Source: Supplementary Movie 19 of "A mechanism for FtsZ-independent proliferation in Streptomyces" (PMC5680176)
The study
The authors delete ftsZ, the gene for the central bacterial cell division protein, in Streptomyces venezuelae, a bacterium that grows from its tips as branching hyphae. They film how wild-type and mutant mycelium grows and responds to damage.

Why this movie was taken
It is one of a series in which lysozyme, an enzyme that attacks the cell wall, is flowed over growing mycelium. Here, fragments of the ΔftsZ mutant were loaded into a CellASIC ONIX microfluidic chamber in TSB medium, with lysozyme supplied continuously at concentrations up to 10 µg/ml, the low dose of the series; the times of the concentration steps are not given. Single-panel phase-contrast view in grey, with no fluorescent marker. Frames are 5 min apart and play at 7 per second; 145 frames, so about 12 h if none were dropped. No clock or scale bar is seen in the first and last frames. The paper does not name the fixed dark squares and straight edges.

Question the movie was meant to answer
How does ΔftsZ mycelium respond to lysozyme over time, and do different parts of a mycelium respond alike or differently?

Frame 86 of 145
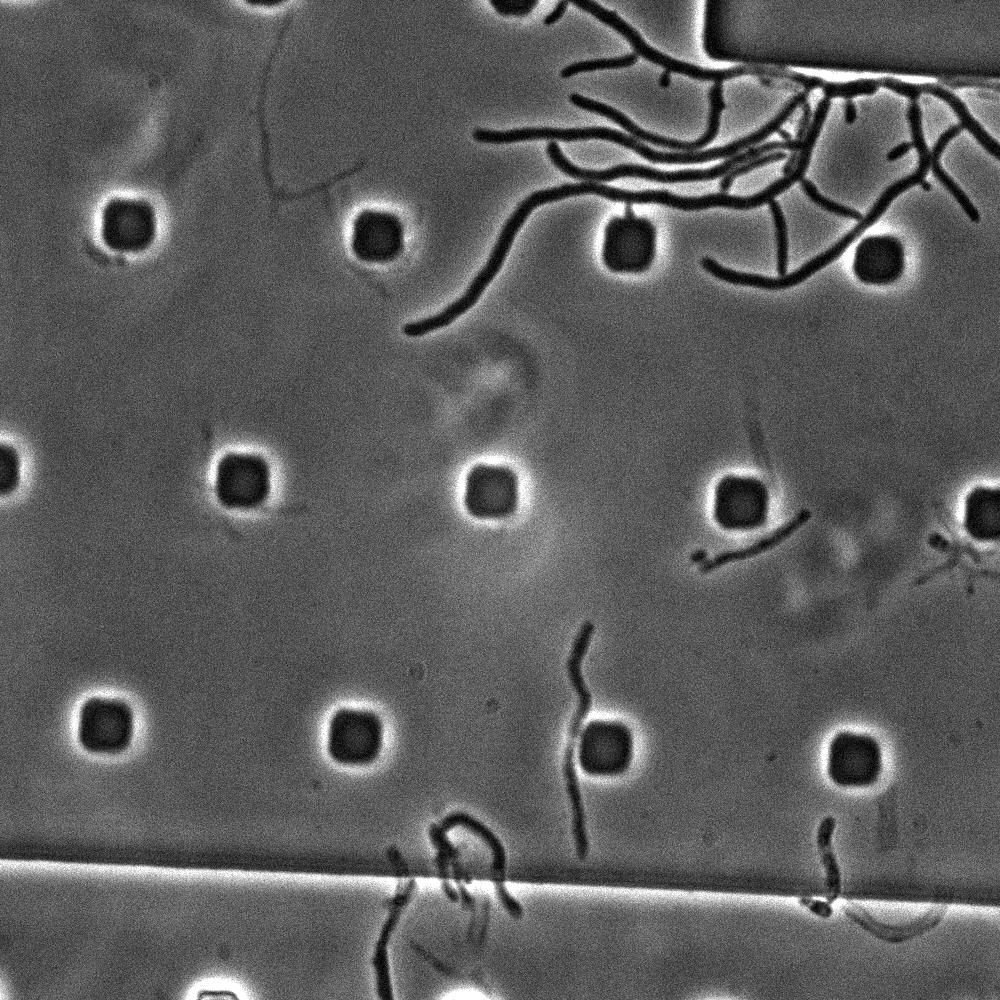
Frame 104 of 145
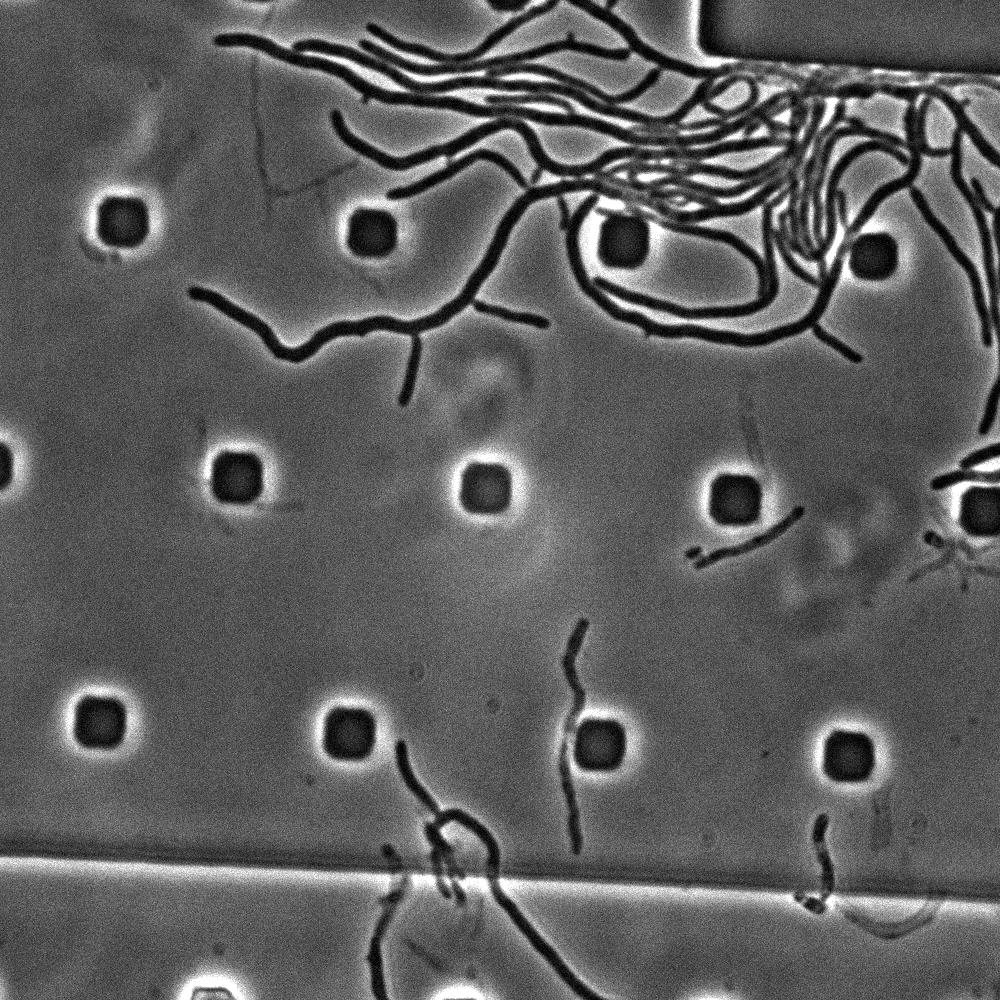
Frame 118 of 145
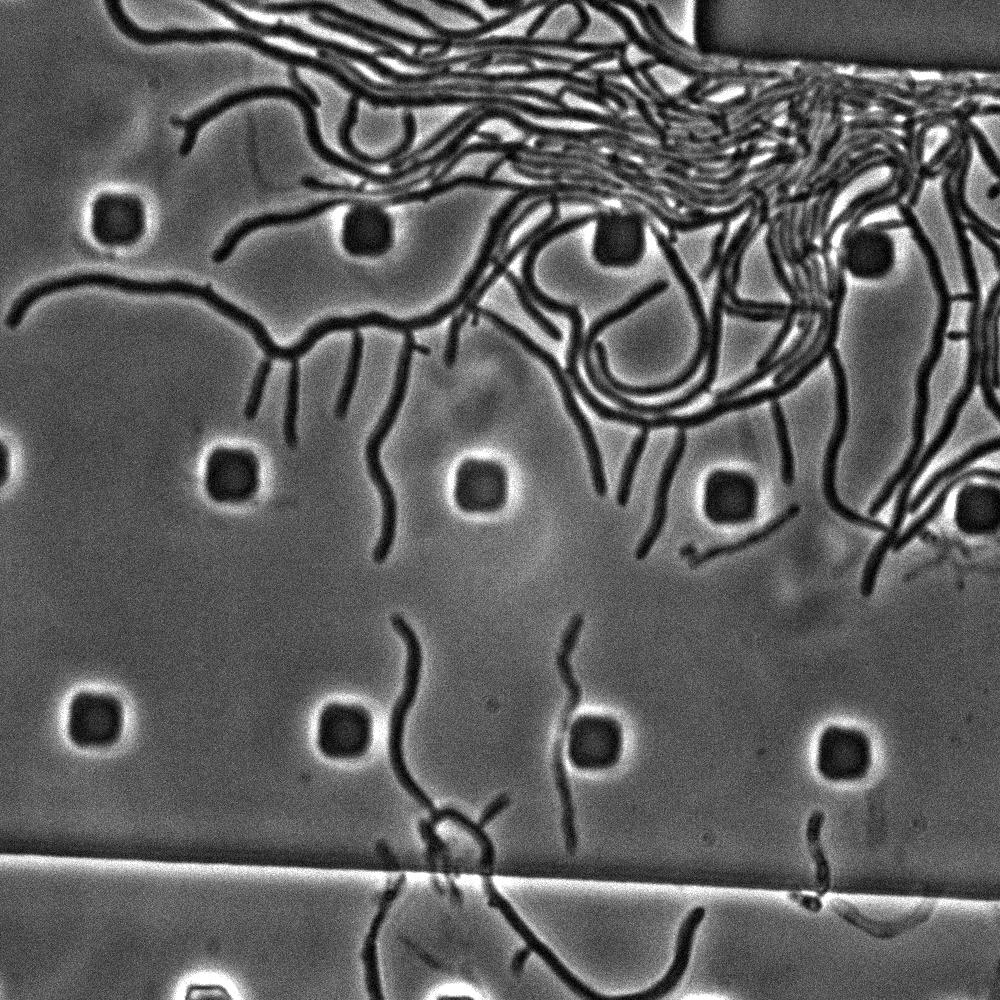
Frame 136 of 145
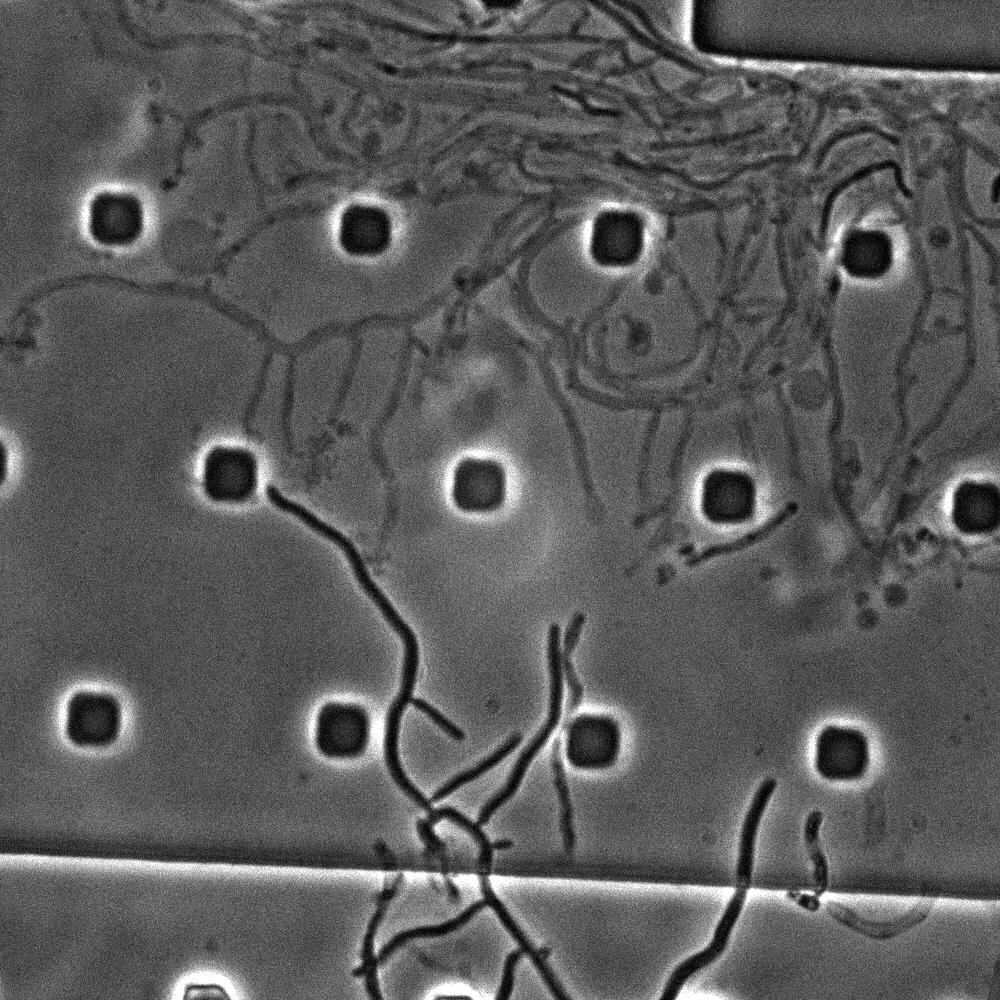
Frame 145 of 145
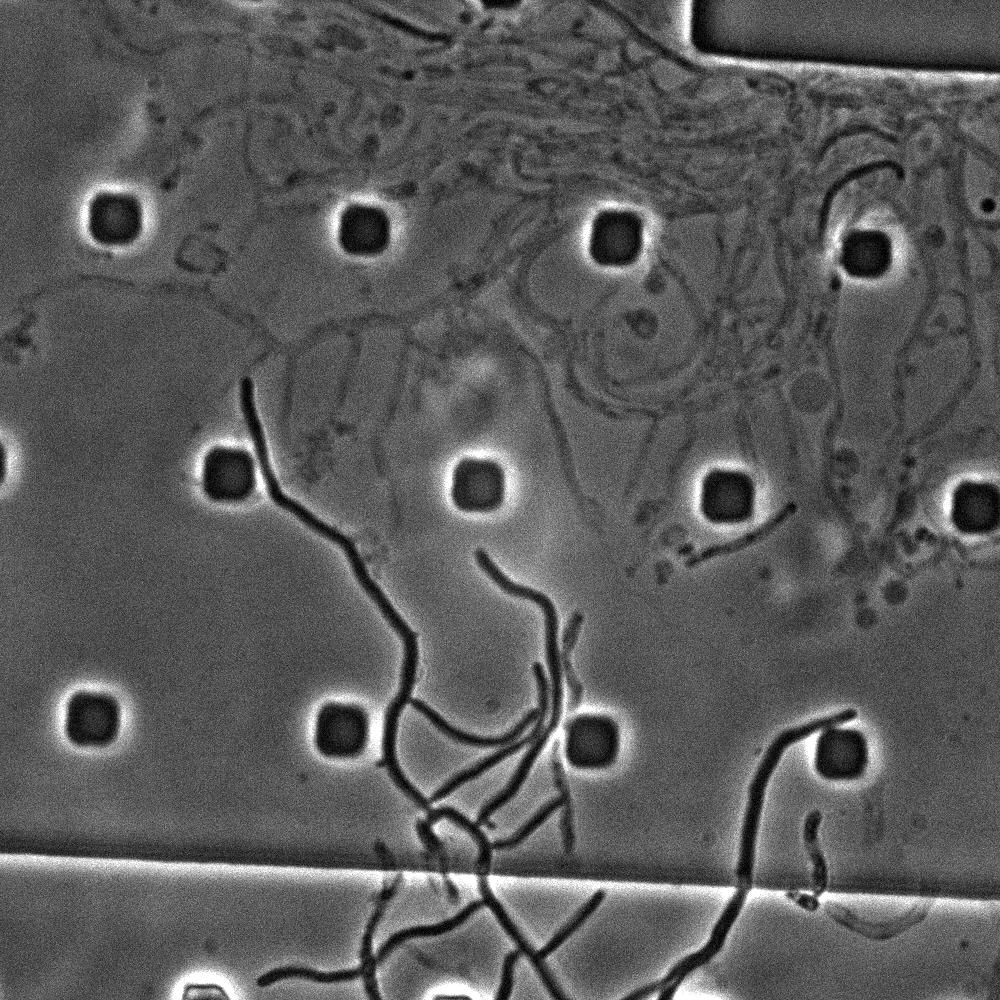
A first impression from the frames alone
Dark segments outlast collapse of the network although FtsZ is absent. Seen: at frame 136 most of the network is pale but several stretches stay dark with abrupt ends. The arc beside the post is still dark at frame 145, shorter at its hooked end, while other segments disappear. Established: membranes can partition ftsZ-null hyphae in S. coelicolor (PMC4909990, cited in the notes). Inference: membrane closed off these stretches before or during the drainage. Their loss or shortening suggests an enclosed protoplast contracting or leaking inside a weakened wall. Whether they form at pre-existing partitions or by resealing during collapse is open.

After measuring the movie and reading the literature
Short filament pieces outlast collapse without division protein
When lysozyme bursts a Streptomyces network lacking the division protein FtsZ, five filament pieces stayed dark longer than the rest; two were still dark about 50 minutes later and one turned into a small dark ball, which suggests, but does not prove, that membrane had sealed them.

What cannot be tested comes first: without a membrane dye, faster frames or lysozyme washout, this movie cannot show that membrane closed the dark pieces, when it did so, or whether they live.

Streptomyces without ftsZ makes no cross-walls, so a broken mycelium should drain as one tube. The first reader saw stretches that stayed dark. That is real. Dark length in the upper network falls from 9523 to 1690 px over frames 133-136, while five pieces that I followed outlast their neighbours. Two of five, an arc beside a post and a parallel arc, are still dark at frame 145. Two of five fade, by frame 137 and by frame 140. One of five, a stub with a rounded end at the picture edge, is replaced at frame 143 by a smooth dark sphere. The arc alone shortens clearly, by about 11% at its hooked end.

The sphere looks like a protoplast leaving a weakened wall, which would require a closed membrane. It is a single event, and the stub is cut by the frame edge. Evidence on the arc is weaker: total darkness fell about 8% as it shortened and no widening was measured, so leakage fits as well as retraction. The arc did not regrow.

Resealing during collapse is my preferred cause, about 60%. Pre-existing cross-membranes, spaced every 7 um in S. coelicolor, should have left many more dark pieces, but leaky ones are not excluded. The hook may end at a branch; overlap prevents proof. The long hypha that faded late may be a separate individual.

Repeats are limited. Persistent pieces are clear in two of five other movies, both pulsed (21 and 24), with regrowth in 21. Among the three other continuous-lysozyme movies there are none; Movie 18 shows only brief late-fading pieces. So the claim covers one mycelial mass under continuous lysozyme.

The source paper already reports surviving fragments after pulses in Fig 3a and Supp Fig 5b, and proposes leakage, membrane retraction and resealing, favoured in crowded mycelium. It lists Movie 19 as total lysis and does not mention these remnants in what I read. The finding is therefore a further, weaker instance of the paper's own idea. What is left as new is small: remnants under continuous lysozyme, one shortening end and one stub-to-sphere event. Membrane dye at intervals of seconds, followed by washout, would decide.

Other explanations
(1) Partitions already present (cross-membranes), ~20%. For: reported in the S. coelicolor ftsZ null, one per ~7 um; fading is staggered. Against: at that density many pieces should remain, yet most dark length is lost in ~15 min; the source paper saw none in living hyphae. Permeable ones are not excluded.
(2) Separate individuals tangled in the mass, ~12% for the arcs, perhaps 40% for the long hypha; the edge stub cannot be assigned because its other end lies off the frame. For: several fragments were loaded and the lower mycelium is separate and keeps growing. Against for the arcs: both ends are in the field and blunt.
(3) Dead or gelled cytoplasm that stays dark, ~7%. For: the paper reports colonies staying dark without growth at this dose; no arc growth. Against: the single stub-to-sphere event, which concerns another piece, not the arcs.
(4) Focus, overlap or display artefact, ~1%.

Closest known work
PMC5680176 (source, opened): nearest. Same strain, chip and enzyme; survival of sealed fragments and the resealing model are already there. Left as new: transient remnants under continuous lysozyme in a movie classed as total lysis, one shortening end and one stub-to-sphere event.
PMC4909990 (opened, passages): cross-membranes in the S. coelicolor ftsZ null, the rival partition.
PMC8748795 (opened, passages): sepX mycelium without cross-walls lyses often; sealed pieces not seen in those passages.
PMC5847170 (opened, passages): lysozyme helps protoplasts escape the wall in Gram-positives under osmoprotection; here medium is TSB.
PMC6279842, PMC9981463 (search abstracts only): wall-deficient actinomycete cells under hyperosmotic stress; endolysin-driven extrusion in Listeria.

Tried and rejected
Swelling of the arc on shortening: not seen, and the width noise (~1 px) exceeds the expected ~0.7 px. Volume match of stub and sphere: stub clipped. Tracing the arc to a parent through frames 92-134: crossings prevent it. Dark length as survivor fraction: contaminated, upper bound only. Spheres in general as proof of sealing: rejected, since many pale spheres sit at lysed tips.

